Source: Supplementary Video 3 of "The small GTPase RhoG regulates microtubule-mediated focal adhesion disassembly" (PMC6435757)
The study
The authors stably silence RhoG, a Rho-family GTPase related to Rac, with shRNA in human SUM159 breast cancer cells. They compare these cells with controls carrying a non-targeting shRNA, looking at focal adhesions (the contacts between cell and substrate), the cell edge and the cytoskeleton.

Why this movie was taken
It is the control (CTRL, non-targeting shRNA) example, paired with a separate movie of RhoG-silenced cells. Cells express GFP-paxillin (green), a marker of focal adhesions; the remaining diffuse green signal also shows the cell outline. Single panel, confocal microscopy, one frame every 10 s for about 1 h; the clock at top left reads min:sec, from 00:00 to 64:00. Scale bar 10 µm. Live cells were imaged in glass-bottom dishes; whether this one was coated is not stated. No drug treatment is mentioned.

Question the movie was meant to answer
In control cells, how does the cell edge move over about an hour, and how long do individual focal adhesions last?

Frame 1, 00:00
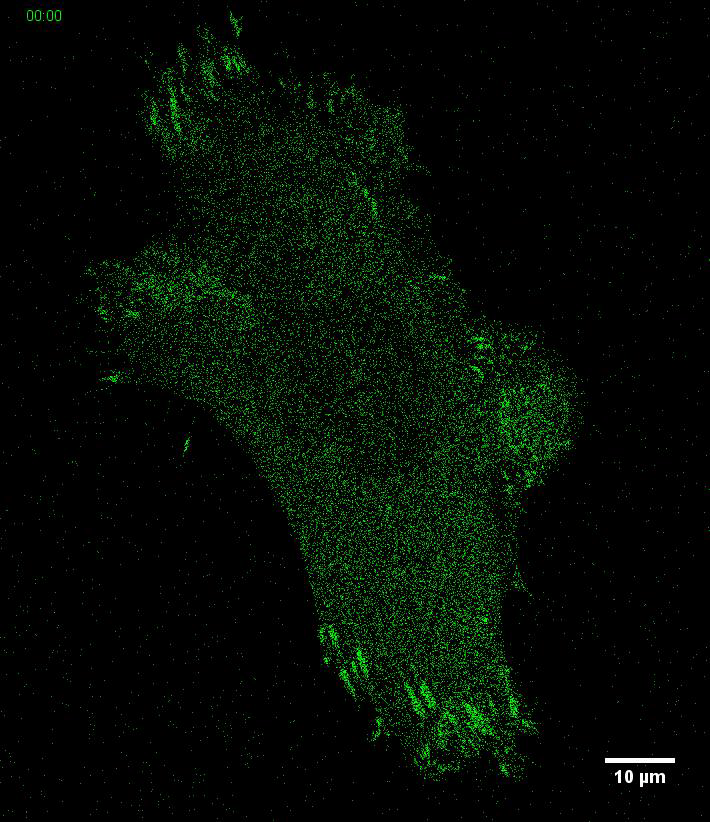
This is a single migratory breast cancer cell spread on a substrate and holding on through focal adhesions. At these sites integrins bind the substrate outside the cell and connect, through talin, vinculin and paxillin, to actin inside. In migrating cells generally, Rac-driven actin polymerisation pushes the edge out and small adhesions form beneath it. Some turn over within minutes, while others lengthen under myosin tension and persist until they are disassembled. RhoG can feed into Rac through ELMO–DOCK180. Because this control keeps its RhoG, it sets the baseline for edge movement and adhesion lifetime.

At the start the cell is multipolar, with no single obvious front. GFP-paxillin marks elongated adhesions several micrometres long, clustered at both ends of the long axis and lying roughly along it, as expected if the two ends pull against each other; actin is not labelled, so the tension is inferred. Two side lobes carry smaller adhesions within hazier paxillin signal, probably young protrusions or thicker, ruffled regions. Between the anchored sites one flank bows smoothly inward with few adhesions, typical of an edge under contractile tension. A lone paxillin streak just outside it may be an adhesion left behind by retraction, but one frame cannot show which edges are advancing.

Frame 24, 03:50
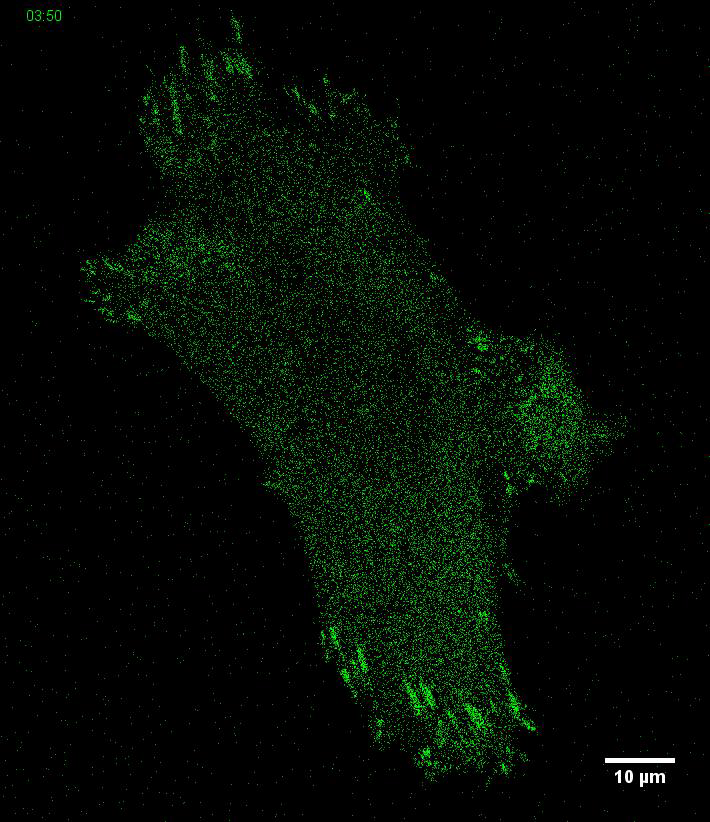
The cell is remodelling its sides while both ends stay anchored. The long GFP-paxillin adhesions at each end barely move or change, so many last longer than four minutes and probably carry most of the traction.

The right lobe advances: from about 02:00 a faint, thin margin spreads beyond the hazy zone, and by 03:50 a narrow tongue reaches about 5 µm past the old edge. This is probably actin-driven, and its outermost part has no distinct adhesions yet. At the opposite lobe, small adhesions sharpen at the tip, while the hazy paxillin band behind them shifts about 5 µm toward the upper pole without carrying those adhesions with it, so it is a separate, moving structure. The adhesion at the lobe's lower corner fades over about three minutes. That corner is drawn in and the flank straightens, consistent with contraction pulling the edge once its anchor weakens.

The lone streak, joined to the flank by a faint thread, stretches and is drawn roughly 3 µm toward the cell before it disappears. This supports a retraction remnant that detaches and recoils rather than one that only loses paxillin. On the upper shoulder, adhesions become longer and more distinct, suggesting maturation under tension.

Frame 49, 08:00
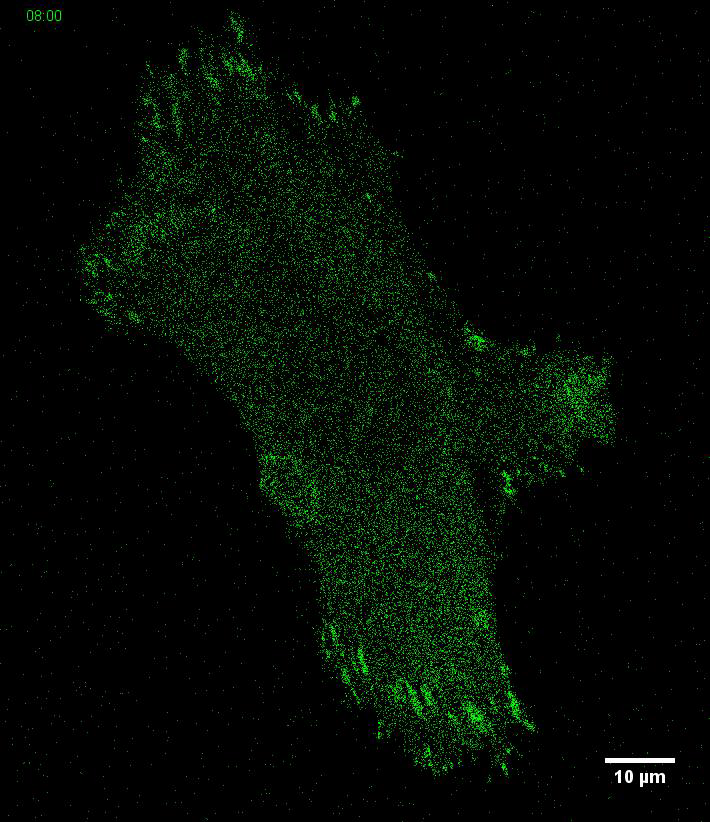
The cell starts a travelling paxillin ring on its left flank while protrusion shifts between its sides. A bright paxillin focus appears at the flank margin by about 05:00 and opens into a hollow ring roughly 9 by 12 µm across by 08:00, although the edge beside it moves outward by only 1–2 µm. A widening ring fits a wave of actin assembly, on either the upper or the lower membrane, better than adhesions; actin is not labelled.

The hazy band in the left lobe also keeps moving toward the upper pole, and the notch above the lobe fills in by several micrometres as the band reaches it. In the right lobe, the hazy zone moves outward with the margin, and the narrow tongue gives way to a broader, blunter front. Local Rac-driven actin assembly is a likely common cause.

Small adhesions inside the right lobe fade, while the anchors at its two base corners persist and its lower rim draws in, so contraction probably narrows the sides as protrusion focuses at the tip. The upper shoulder retracts, leaving its edge scalloped between remaining adhesions, as expected if contraction pulls membrane inward between anchors. Many long adhesions at the two poles now exceed eight minutes.

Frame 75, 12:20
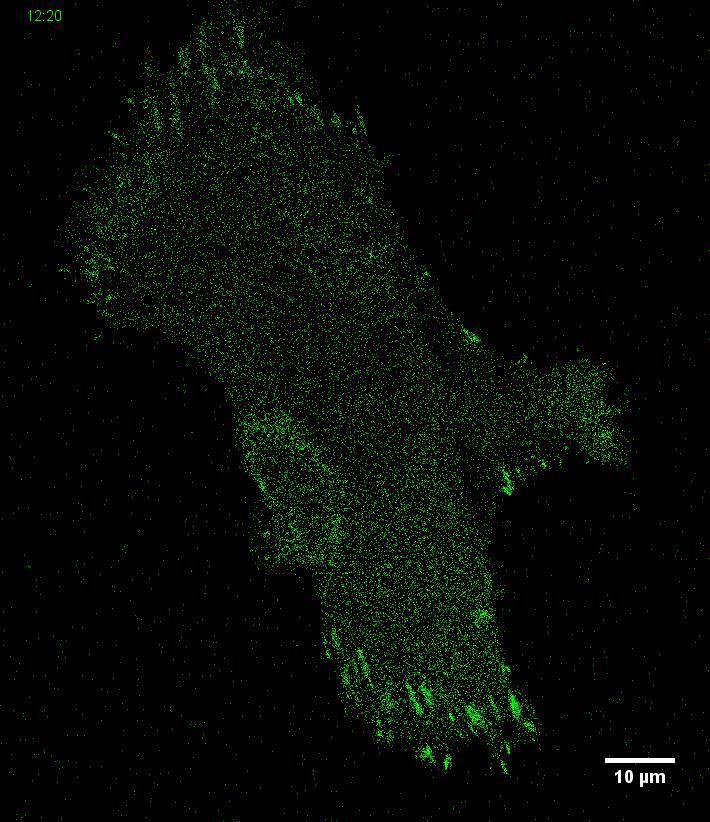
The cell now spreads most strongly along its left side, where the paxillin ring reaches the edge. The ring keeps widening, to about 16 by 23 µm by 12:20, with its inner front moving into the cell at roughly 1 µm per minute. From about 10:00 the margin beside its lower end pushes outward by about 6 µm in two to three minutes and then toward the lower pole, leaving a stepped corner. The wave that forms the ring may therefore carry the actin machinery that drives the new lamellipodium; its steady travel argues against ordinary adhesions, which stay put. A few short streaks near the new margin may be new adhesions.

The edge between the left lobe and upper pole also fills outward, and a faint margin extends past the upper adhesions, which stay in place, as expected when actin assembly advances membrane over fixed anchors. The right lobe's haze weakens; its tip advances only slightly as its lower rim draws in between adhesions. Scattered spots at the lobe's lower base have gathered into one elongated anchor, consistent with maturation under load. Many lower-pole adhesions now exceed 12 minutes, and membrane between the outermost ones is drawn in, probably by contraction.

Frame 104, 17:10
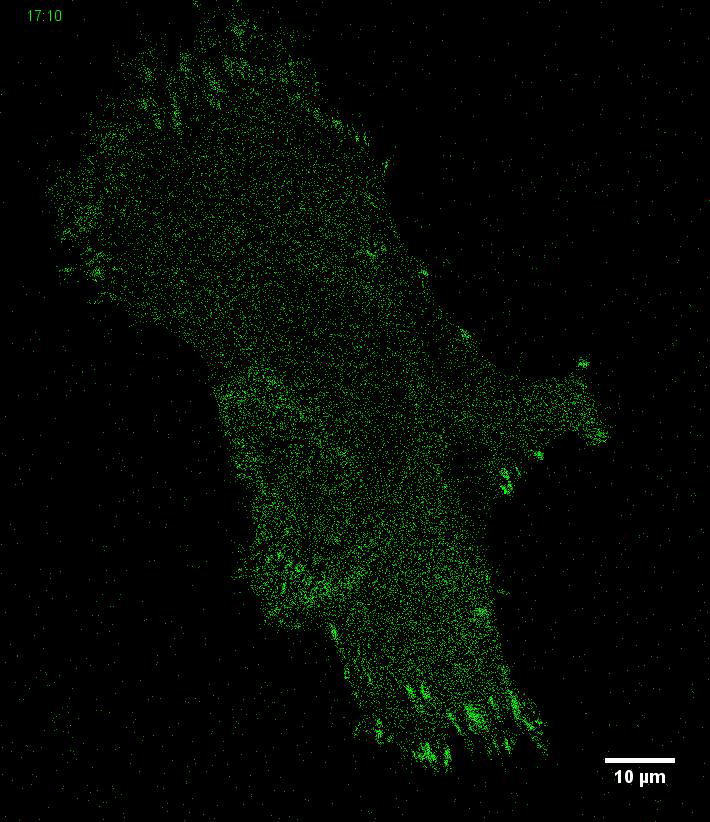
The left-flank protrusion is now the cell's most active front, and it begins to anchor itself. Its lower margin advances toward the lower pole by roughly 8–9 µm in five minutes, with the ring's lower front just behind it. Its upper part also moves outward, by a few micrometres. Short GFP-paxillin streaks become distinct behind the lower margin by 16:20–17:10, probably nascent adhesions forming as integrins engage beneath the new lamellipodium.

The paxillin ring keeps expanding and starts to break open: its innermost side thins, while its lower part merges with the protrusion and its upper part stays bright as it moves up the flank at about 1 µm per minute. It travels as a front rather than staying at one site.

The right lobe stops advancing and its tip withdraws about 3–4 µm. Its haze thins as paxillin concentrates at the two tip corners and the edge between them bows inward, suggesting contraction against remaining anchors.

The upper pole and left lobe keep extending thin margins past older adhesions. At the lower pole, core adhesions exceed 17 minutes, while several along its left side fade and its corners spread slightly.

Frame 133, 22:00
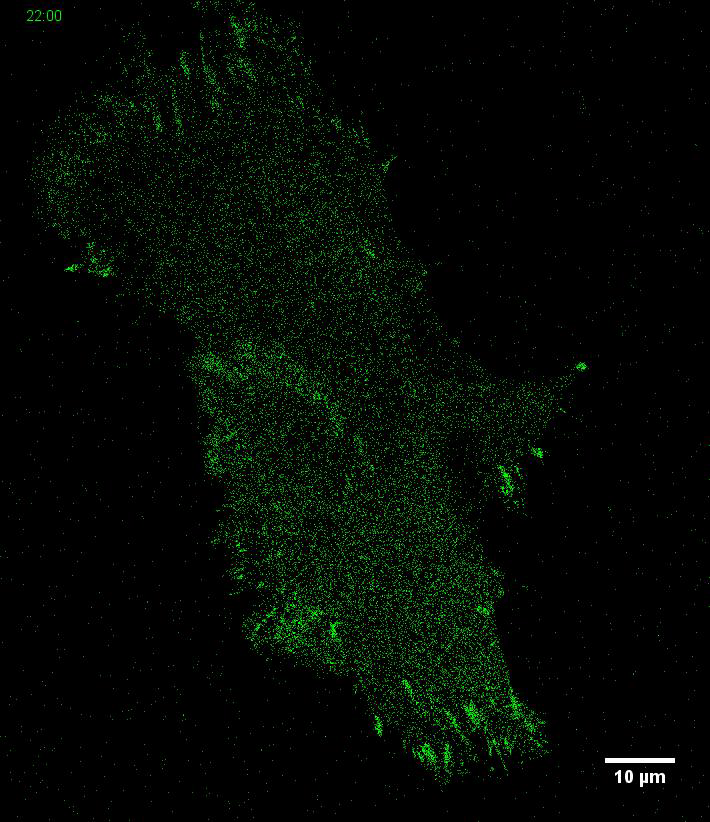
The cell now reinforces its left side while the right lobe lets go one anchor at a time. The right lobe loses the paxillin at its lower tip corner by about 20:20, and the edge there draws back several micrometres. The upper corner still holds, leaving the lobe tapered to a thin tether. At the lobe's base, the elongated anchor that formed earlier persists and is slightly larger, consistent with load being held there. Small adhesions along the right flank also fade.

On the left, the lower protrusion advances about 5 µm and engulfs the adhesion that had marked the cell's side. Earlier streaks behind the front fade as new ones form nearer the margin, suggesting turnover within minutes.

The upper front of the paxillin ring is now a long arc that reaches across the dim, paxillin-poor oval that is probably the nucleus, in focus together with the adhesions. Dorsal ruffles usually avoid the nucleus (PMC4289068), whereas ventral actin waves in another human cell line carry paxillin and move about 1.6 µm per minute (PMC3206032). A ventral wave is therefore the better guess, though depth was not imaged.

Upper-pole adhesions look longer, probably under tension, and several lower-pole core adhesions now exceed 22 minutes.

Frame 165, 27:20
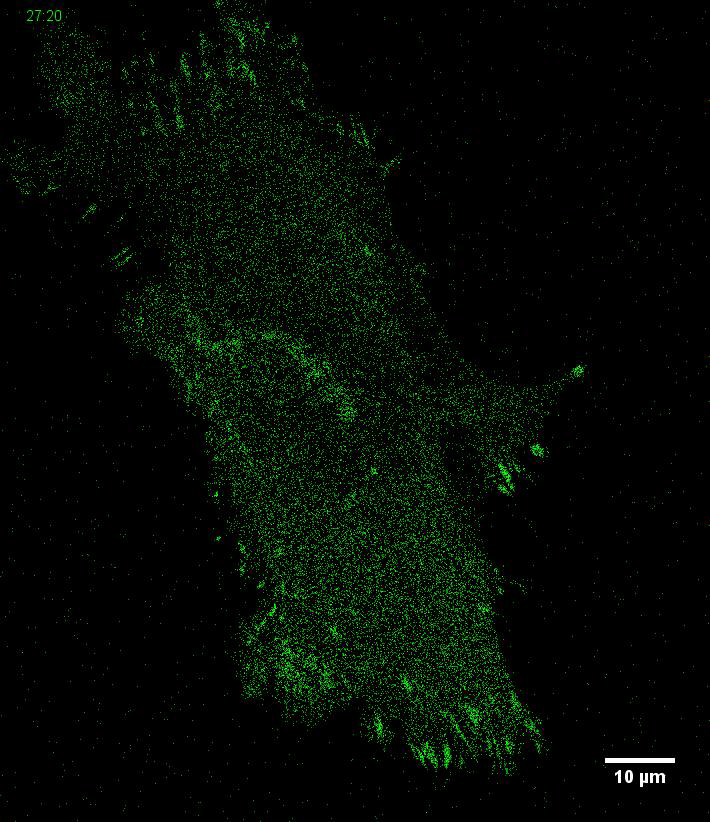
The cell shifts its protrusive activity up the left side while the right lobe holds. The left lobe splits into two broad fingers as its middle stays put: one advances by at least 10 µm toward the upper-pole side, the other several micrometres outward. Along its lower rim, the outermost adhesion is lost by 23:50; the remaining paxillin streaks shift gradually inward with the edge, suggesting adhesion sliding or replacement under contraction.

A new bulge emerges from the left flank around 25:30, just where the outer end of the paxillin arc has met the margin, so the travelling wave may seed a fresh lamellipodium there; the arc's inner end continues across the nucleus. Just below the bulge the flank draws in slightly, leaving small paxillin spots at or outside the edge. The lower-left protrusion still advances, by about 7 µm. The adhesion it engulfed dims but stays in place, now well behind the front, while an oblique streak on its side becomes longer.

The right lobe's tip anchor persists, so its stepwise release has paused. Several lower-pole core adhesions now exceed 27 minutes, although the pole's outer margin withdraws slightly.

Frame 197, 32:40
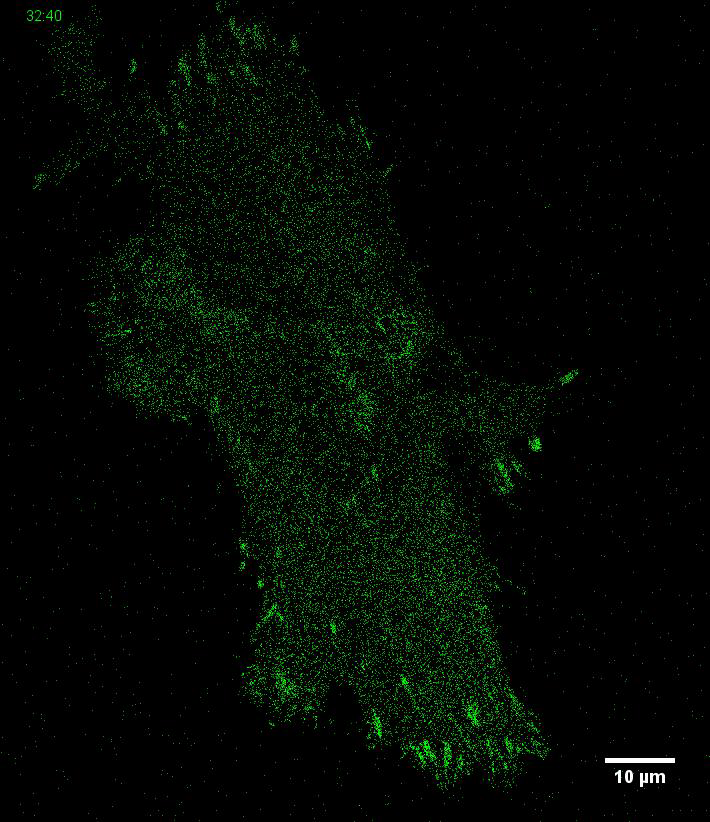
The cell switches its leading activity to the left-flank bulge and withdraws the protrusions on either side. The bulge grows outward by about 5 µm, mostly before 30:50, then stalls at its tip. Short GFP-paxillin streaks pointing toward that edge are clear by 31:50, probably new adhesions gripping beneath the young lamellipodium as it slows.

The left lobe loses its remaining lower-rim adhesions by about 30:50. Its outer finger then narrows to a spike ending in a paxillin streak, drawn back about 4 µm, as expected when contraction pulls membrane toward a surviving anchor; its upper finger runs out of the field by about 29:30 and then narrows too. Below the bulge the flank also draws in, and the lower-left protrusion stops advancing and narrows.

The paxillin arc breaks in two: one part stays behind the left bulge, the other keeps moving across the nucleus. From about 29:00 a second focus lights up between the nucleus and the right flank and opens into a small ring by 30:50, about 8 µm wide by 32:40, so a new wave has probably started there. The right lobe's tip anchor lengthens and shifts slightly inward, suggesting sliding under load. Some lower-pole adhesions now exceed 32 minutes.

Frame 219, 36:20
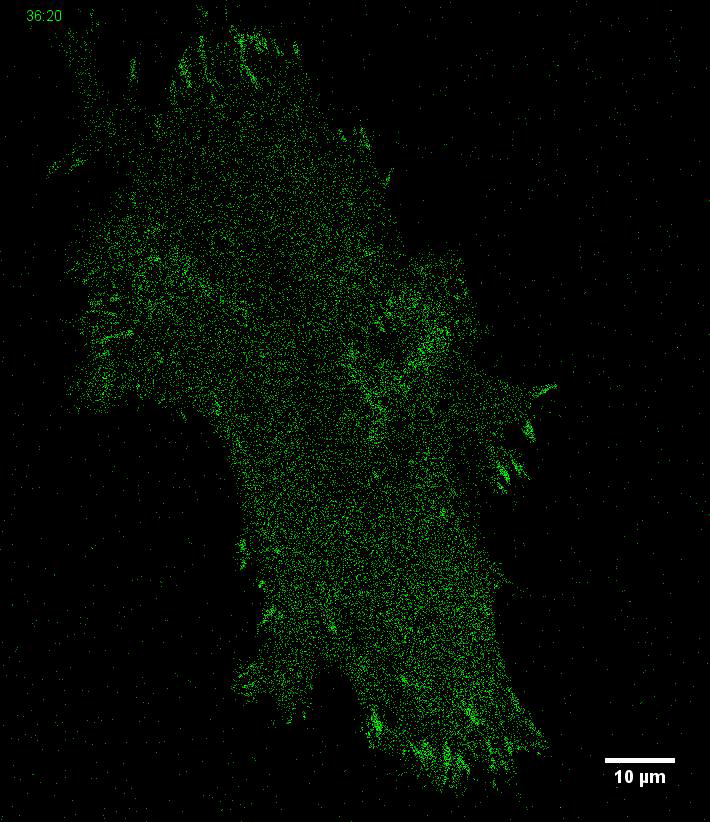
The cell opens a new front on its right flank, just above the right lobe. The paxillin ring noted there widens, and as its outer front comes within about 4 µm of the margin, from about 33:20, the flank bulges beside it, gaining roughly 7 µm by 36:20. The left-flank bulge also arose where a paxillin front met the edge, so wave and protrusion may share local Rac-driven actin assembly, neither of which is labelled. Only small paxillin dots lie behind the new margin so far, with no clear elongated adhesions.

The left bulge resumes advancing by about 3–5 µm, and its paxillin streaks lengthen behind the edge, suggesting that they are maturing under load. Older protrusions yield: the left lobe's fingers thin and draw back, and the lower-left protrusion narrows, although the adhesion it engulfed remains in place. The right lobe's tip anchor moves about 3 µm inward while the adhesions at its base stay put, strengthening the case for sliding. At the upper pole, adhesions lengthen as the margin recedes slightly, while several lower-pole adhesions now exceed 36 minutes.

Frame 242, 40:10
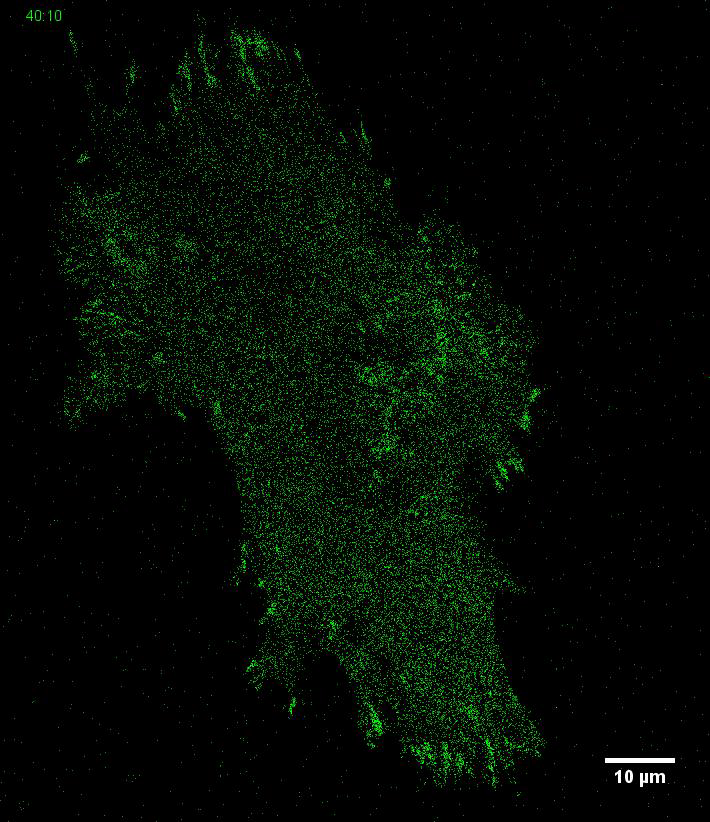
The right-flank protrusion becomes the cell's leading front, while older protrusions lose ground. The right-flank bulge widens steadily, gaining about 7–8 µm toward the right lobe and several micrometres toward the upper pole. By 40:10 it has filled the notch above the lobe, so the two merge into one broad edge. The lobe's tip anchor slides another 2 µm inward, shortens, turns along this margin and comes to rest, while the base cluster holds, so its load has probably changed. Short, faint paxillin streaks inside the bulge may be nascent adhesions.

The paxillin ring keeps widening around a dim centre, runs into the older arc over the nucleus and breaks into fragments; its outer front follows the margin outward at about 1 µm per minute. Such fronts again fit an actin wave rather than adhesions. Meanwhile the left lobe collapses: one finger shrinks to a thread ending in a paxillin streak, the other leaves a nearly isolated spot, as expected when contraction withdraws membrane faster than adhesions release. The upper part of the left-flank bulge spreads modestly beside it. The lower-left protrusion draws in between a few bright tip adhesions, whereas adhesions at both poles persist, some at the lower pole now for over 40 minutes.

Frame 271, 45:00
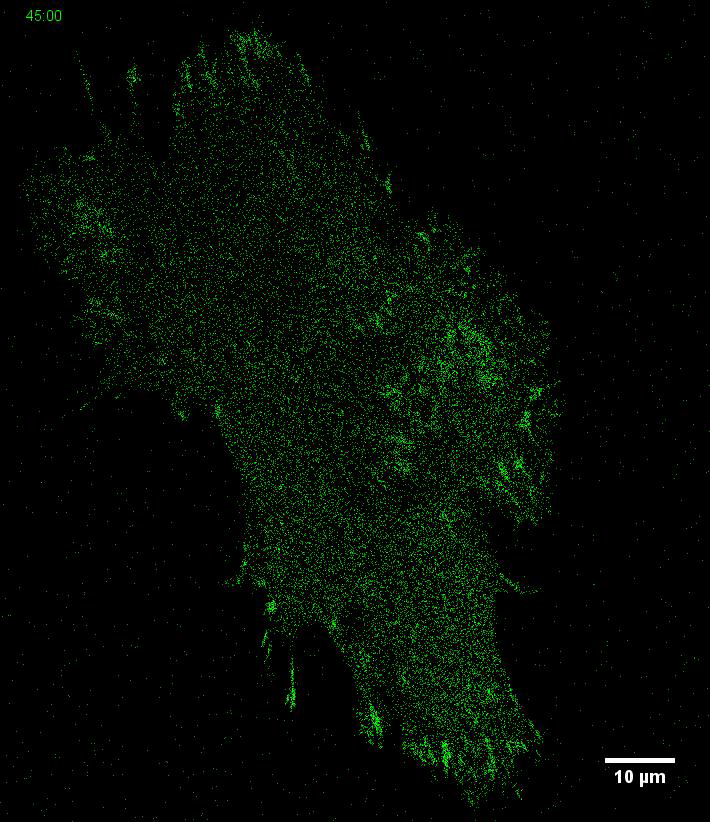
The cell now pushes its right front past its old anchors and clears out failed protrusions elsewhere. Membrane advances about 2–3 µm beyond the right lobe's former tip adhesions. From about 42:40 it also spreads some 6 µm below the base cluster, where a long oblique streak and finer ones suggest new adhesions or microspikes. The tip adhesions, which slid inward while this edge retracted, now stay put, as expected if actin polymerisation carries the margin over gripping sites. The base cluster's main adhesion has now lasted about 35 minutes since it gathered from small spots.

The upper left-flank bulge advances about 5 µm, engulfing the spot isolated when the left lobe collapsed. This side is therefore reprotruding, with hazy paxillin behind its edge. The corner below it thins to a spike, while the lower-left protrusion withdraws, leaving threads that end in paxillin, probably retraction fibres. The left lobe's outermost streak fades, perhaps as its adhesion disassembles.

Upper-pole adhesions hold, and the lower pole's tip extends by 2–3 µm while some of its core adhesions pass 45 minutes. A large adhesion behind them, present since the start, fades to a faint smear, probably disassembling as load moves to those nearer the tip.

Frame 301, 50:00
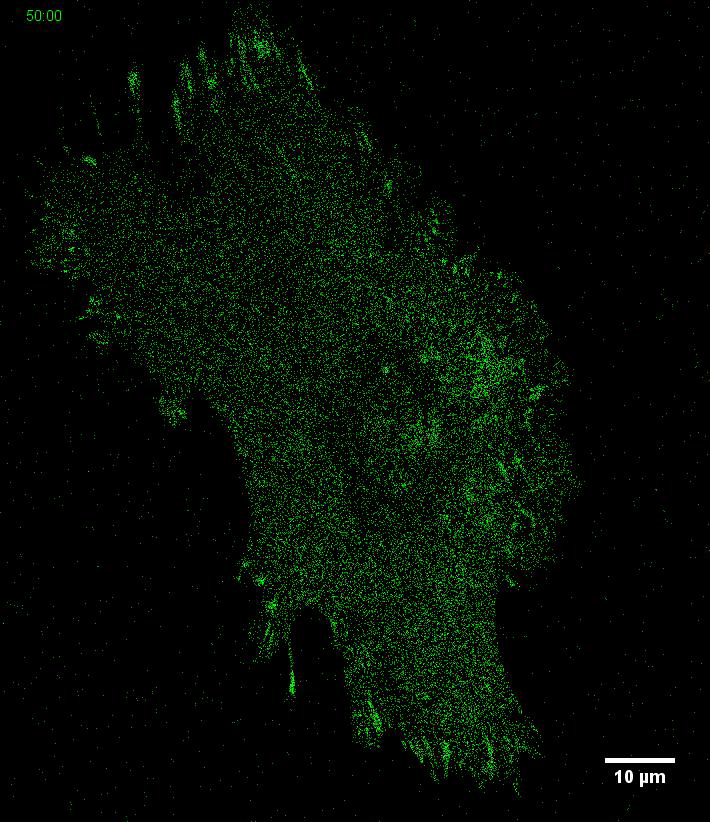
The cell extends its right front toward the lower pole while its older anchors there weaken unevenly. Below the base cluster the margin gains about 8 µm, filling the notch and taking in most of the side spike. The long oblique paxillin streak stays sharp until about 48:50; then its inner half fades while its outer end holds, so this young adhesion has already outlasted five minutes. In the base cluster, the older adhesion shrinks by about a third after some 40 minutes, probably disassembling as the front moves on, whereas its neighbour keeps its brightness. The inner paxillin patch left by the wave shrinks while the outer one persists.

A thin margin also fills the scalloped shoulder near the upper pole, with small new adhesions beneath it, and the pole's tip extends about 3 µm past adhesions that hold. On the left, the bulge stalls: its haze fades, leaving small spots near the edge, consistent with actin-driven protrusion giving way to adhesion. Below it the spike withdraws and a short protrusion forms from about 47:30. The lower pole's tip retracts 2–3 µm, losing its recent gain, though some core adhesions appear to pass 50 minutes.

